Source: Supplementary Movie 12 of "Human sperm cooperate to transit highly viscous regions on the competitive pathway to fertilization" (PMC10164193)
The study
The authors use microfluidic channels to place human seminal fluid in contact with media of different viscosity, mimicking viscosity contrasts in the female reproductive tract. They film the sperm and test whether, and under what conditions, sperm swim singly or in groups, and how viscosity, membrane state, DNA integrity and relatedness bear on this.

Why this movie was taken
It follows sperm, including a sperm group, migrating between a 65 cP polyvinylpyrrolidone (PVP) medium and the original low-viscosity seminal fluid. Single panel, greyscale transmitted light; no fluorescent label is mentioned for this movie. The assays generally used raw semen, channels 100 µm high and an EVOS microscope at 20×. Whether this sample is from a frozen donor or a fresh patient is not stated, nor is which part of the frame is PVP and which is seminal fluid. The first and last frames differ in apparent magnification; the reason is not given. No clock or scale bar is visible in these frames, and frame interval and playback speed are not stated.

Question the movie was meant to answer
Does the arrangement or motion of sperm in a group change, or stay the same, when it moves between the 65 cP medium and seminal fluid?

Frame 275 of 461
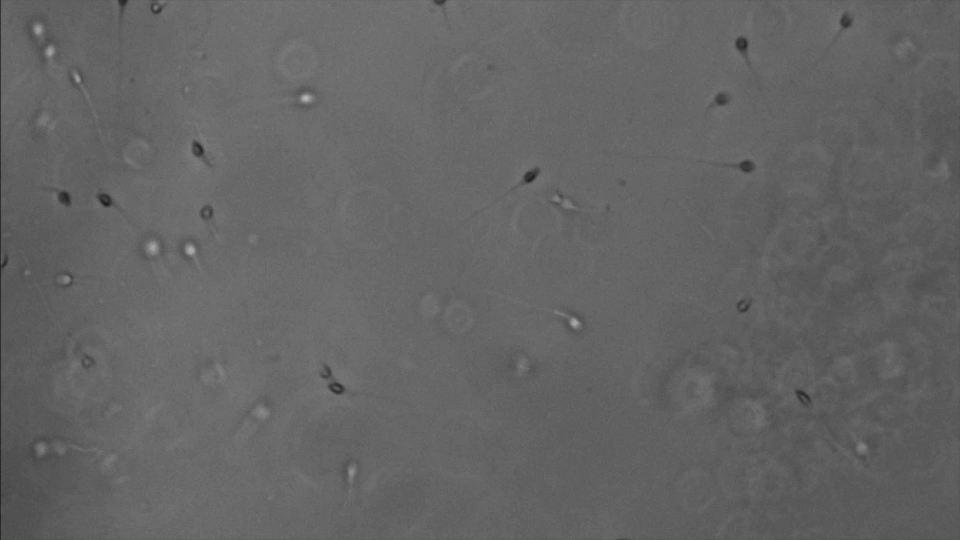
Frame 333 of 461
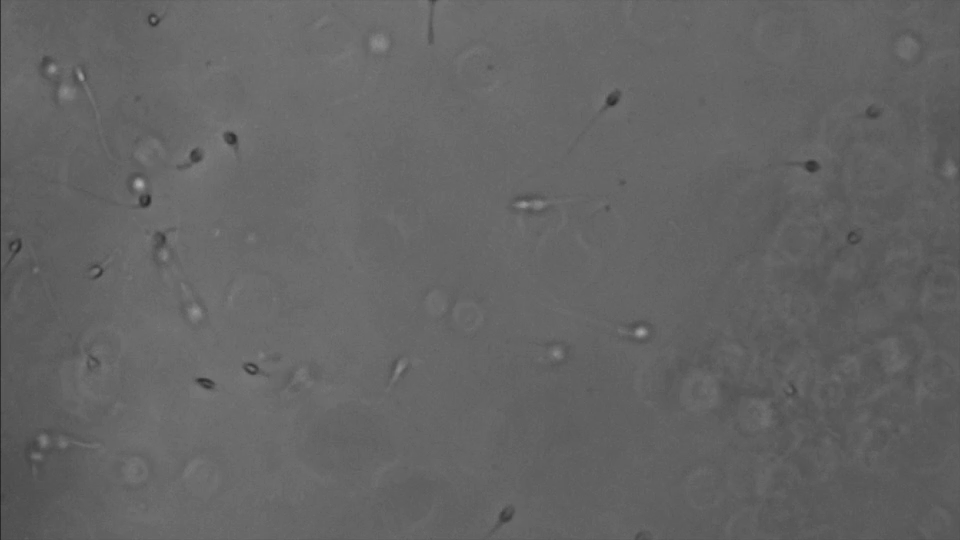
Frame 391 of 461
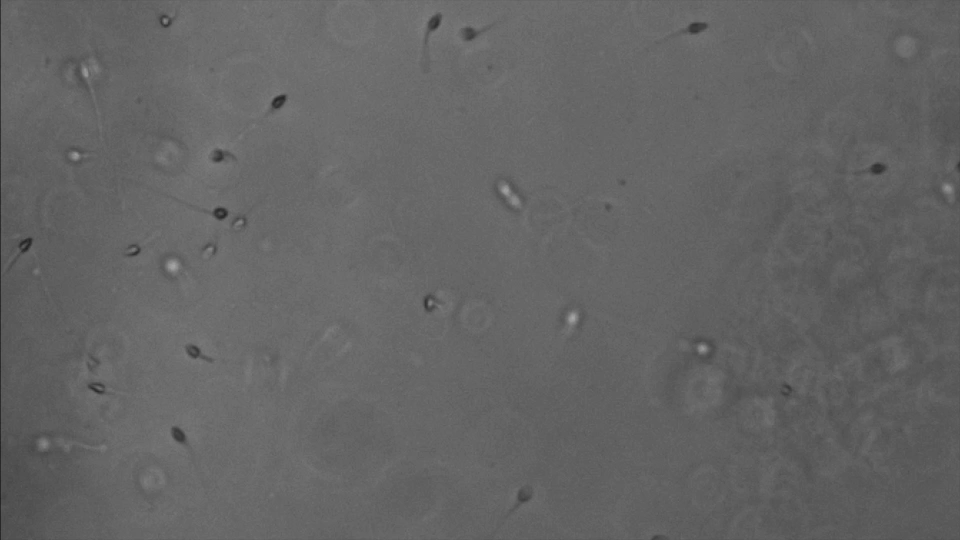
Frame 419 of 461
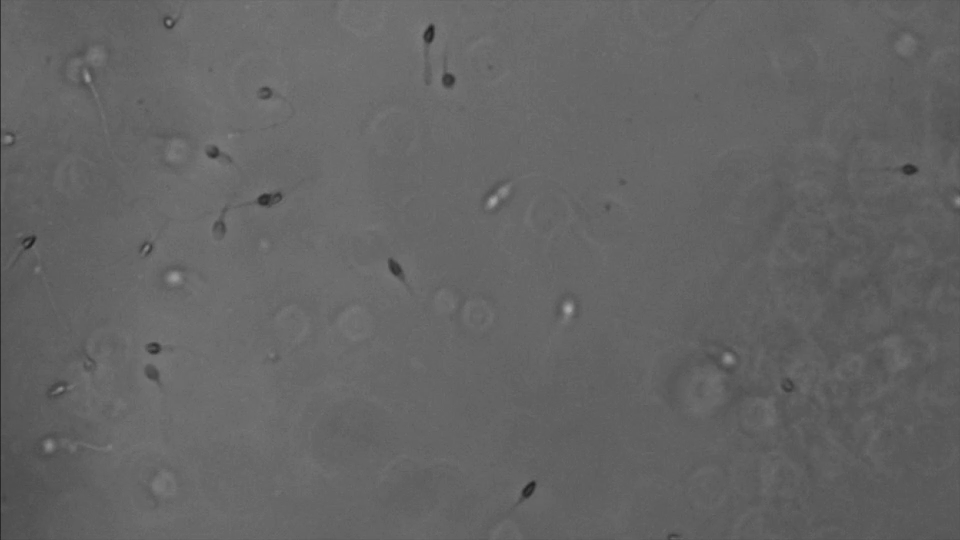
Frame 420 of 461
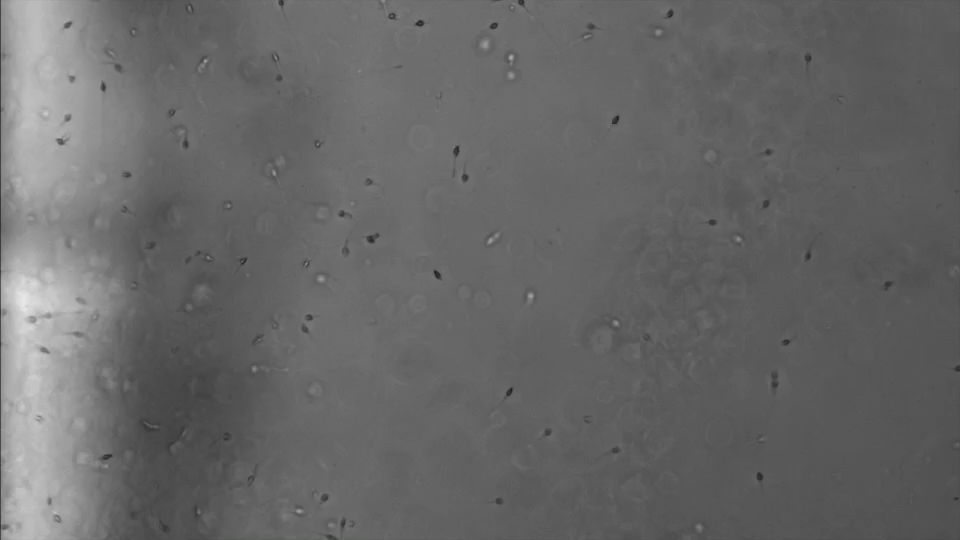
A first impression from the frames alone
A long-lived pair comes apart lengthwise, and both cells keep the same heading. Seen: the two heads stay in contact through all earlier turns. From about 295 they separate, reaching about three head lengths by about 317 and more than six by 391. Both cells keep swimming the same way instead of recoiling or diverging. Inference: this looks like slow slippage of a weak contact under unequal thrust. It fits dissolution of grouping on leaving viscous medium, but it is one event without a visible boundary.

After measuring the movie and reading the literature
Paired human sperm come apart, leader pulling ahead
In this one pair, two linked human sperm separate because the front cell swims faster than the rear one while both carry on in broadly the same direction, which is the group break-up the movie was published to show.

What this movie cannot test comes first. Local viscosity at the split site is not visible, thrust is not measured, and no matched pair in uniform 65 cP PVP was available. The cause of this break-up is therefore inferred.

What is seen is one pair of human sperm, the rear head lying against the neck of the front cell. It stays together through several turns and then parts with the front cell pulling ahead. The distance between head centres is about 15 px in frames 92-150 and about 20 px from frame 157, before the 'Entering seminal fluid' caption. It falls back to about 18 px at 271-275, then rises almost steadily from about 286-290 to 47 px at 317 and 106 px at 389. With heads about 18 px long, that is 2.5 and 5.7 head lengths. The pair was thus already looser before the reader's onset at 295.

'Same heading' is right only broadly. In 20-frame windows the two headings differ by -18 to 52 degrees after release and by -53 to 29 while attached; only long averages agree within 12 degrees. The leader is faster in 6 of 6 windows from live frame 192 on but only 3 of 5 before. A stuck sperm stays put, and only 1 of 22 other moving tracks is near the pair's course, so neither drift nor flow explains it. A freeze and many duplicates prevent per-second rates.

Ordinary disbanding explains this best. When a head-to-midpiece contact fails, a faster leader is already in front. Both other disbanding movies opened show a break-up. The leader moves ahead in one (Movie 11, by eye) and the cells part at a wide angle in the other (Movie 10), so the geometry is not a rule. Fig. 3a also shows a cell moving ahead. Movie 2's pair in uniform medium stays together where in view, but it is short. Rolling and yaw, the paper's trigger, are hinted at but confounded by focus. A defocused cell passes at the split; the pair survived an earlier close pass.

The source paper reports the event: it cites Movies 11 and 12 for disbanding in seminal fluid and plots disbanding frequency against viscosity. Simulations attribute poor clustering at low viscosity to yaw, and spontaneous release is known in mouse sperm. What is left is a distance curve for one pair, too little to count as new. The caption says 100 cP and the legend 65 cP.

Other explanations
1. More rolling and yaw weakens the bond (the paper's account): about 0.45, compatible with the best explanation. For: lead-head brightness varies more in frames 120-186 (sd 10-11) than before (4-6), and the pair-axis step is largest in 150-186 (7.6 v 4-5 degrees). Against: focus changes over the same interval; brightness sd falls to about 8 in the last attached interval; axis step there is 5.5 degrees.
2. Spontaneous bond failure unrelated to viscosity: about 0.2. For: one pair; loosening precedes the caption. Against: the paper says groups stayed attached in viscous medium for 20 min and reports 82% disbanding into 1 cP, 76 groups; Movie 2's pair stays together, though that movie is short.
3. A passing out-of-focus sperm knocks the pair apart: about 0.05. For: a defocused cell lies beside the pair at 290-309. Against: different focal plane; gap already loosening; pair survived another close pass at 50-70.
4. Two overlapping, unbonded cells: about 0.03. Against: together through turns from frame 1 to about 286.
5. Drift, freeze or splice: under 0.02.

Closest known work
Nearest: PMC10164193 (source; opened in passages): same event, same movie. Left over: a gap curve and headings for one pair.
PMC6197292 (opened, passages): simulated human sperm; yaw and puller phases inhibit clustering in low-viscosity medium. Same direction; differs in being hydrodynamic and unbonded.
PMC4354980 (opened, passages): mouse sperm form and end transient attachments to each other and to surfaces without applied stimuli. Same kind of release; other species, no viscosity step.
PMC9535079 (opened, passages): bull sperm leave and join aligned, unattached clusters in viscoelastic fluid.
PMC9591104 (opened, passages): bull sperm bundles; viscosity does not seem to influence bundling, which differs.
PMC5466690 (abstract only): bovine clusters appear in viscoelastic, not Newtonian, fluids.

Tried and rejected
Stage drift. Flow carrying both cells (1 of 22 other tracks near the pair's course). Splices as the cause (timing only). A sharp rolling onset (confounded by focus). Movie 11 gap tracking: the tracker jumped to other cells, numbers discarded, movie judged by eye. Tracking of frames 34-75 failed; judged by eye. Movie 8 group could not be followed through pans. No matched rate in uniform 65 cP PVP: Movie 2 is 40 cP, short, and its heads overlap.

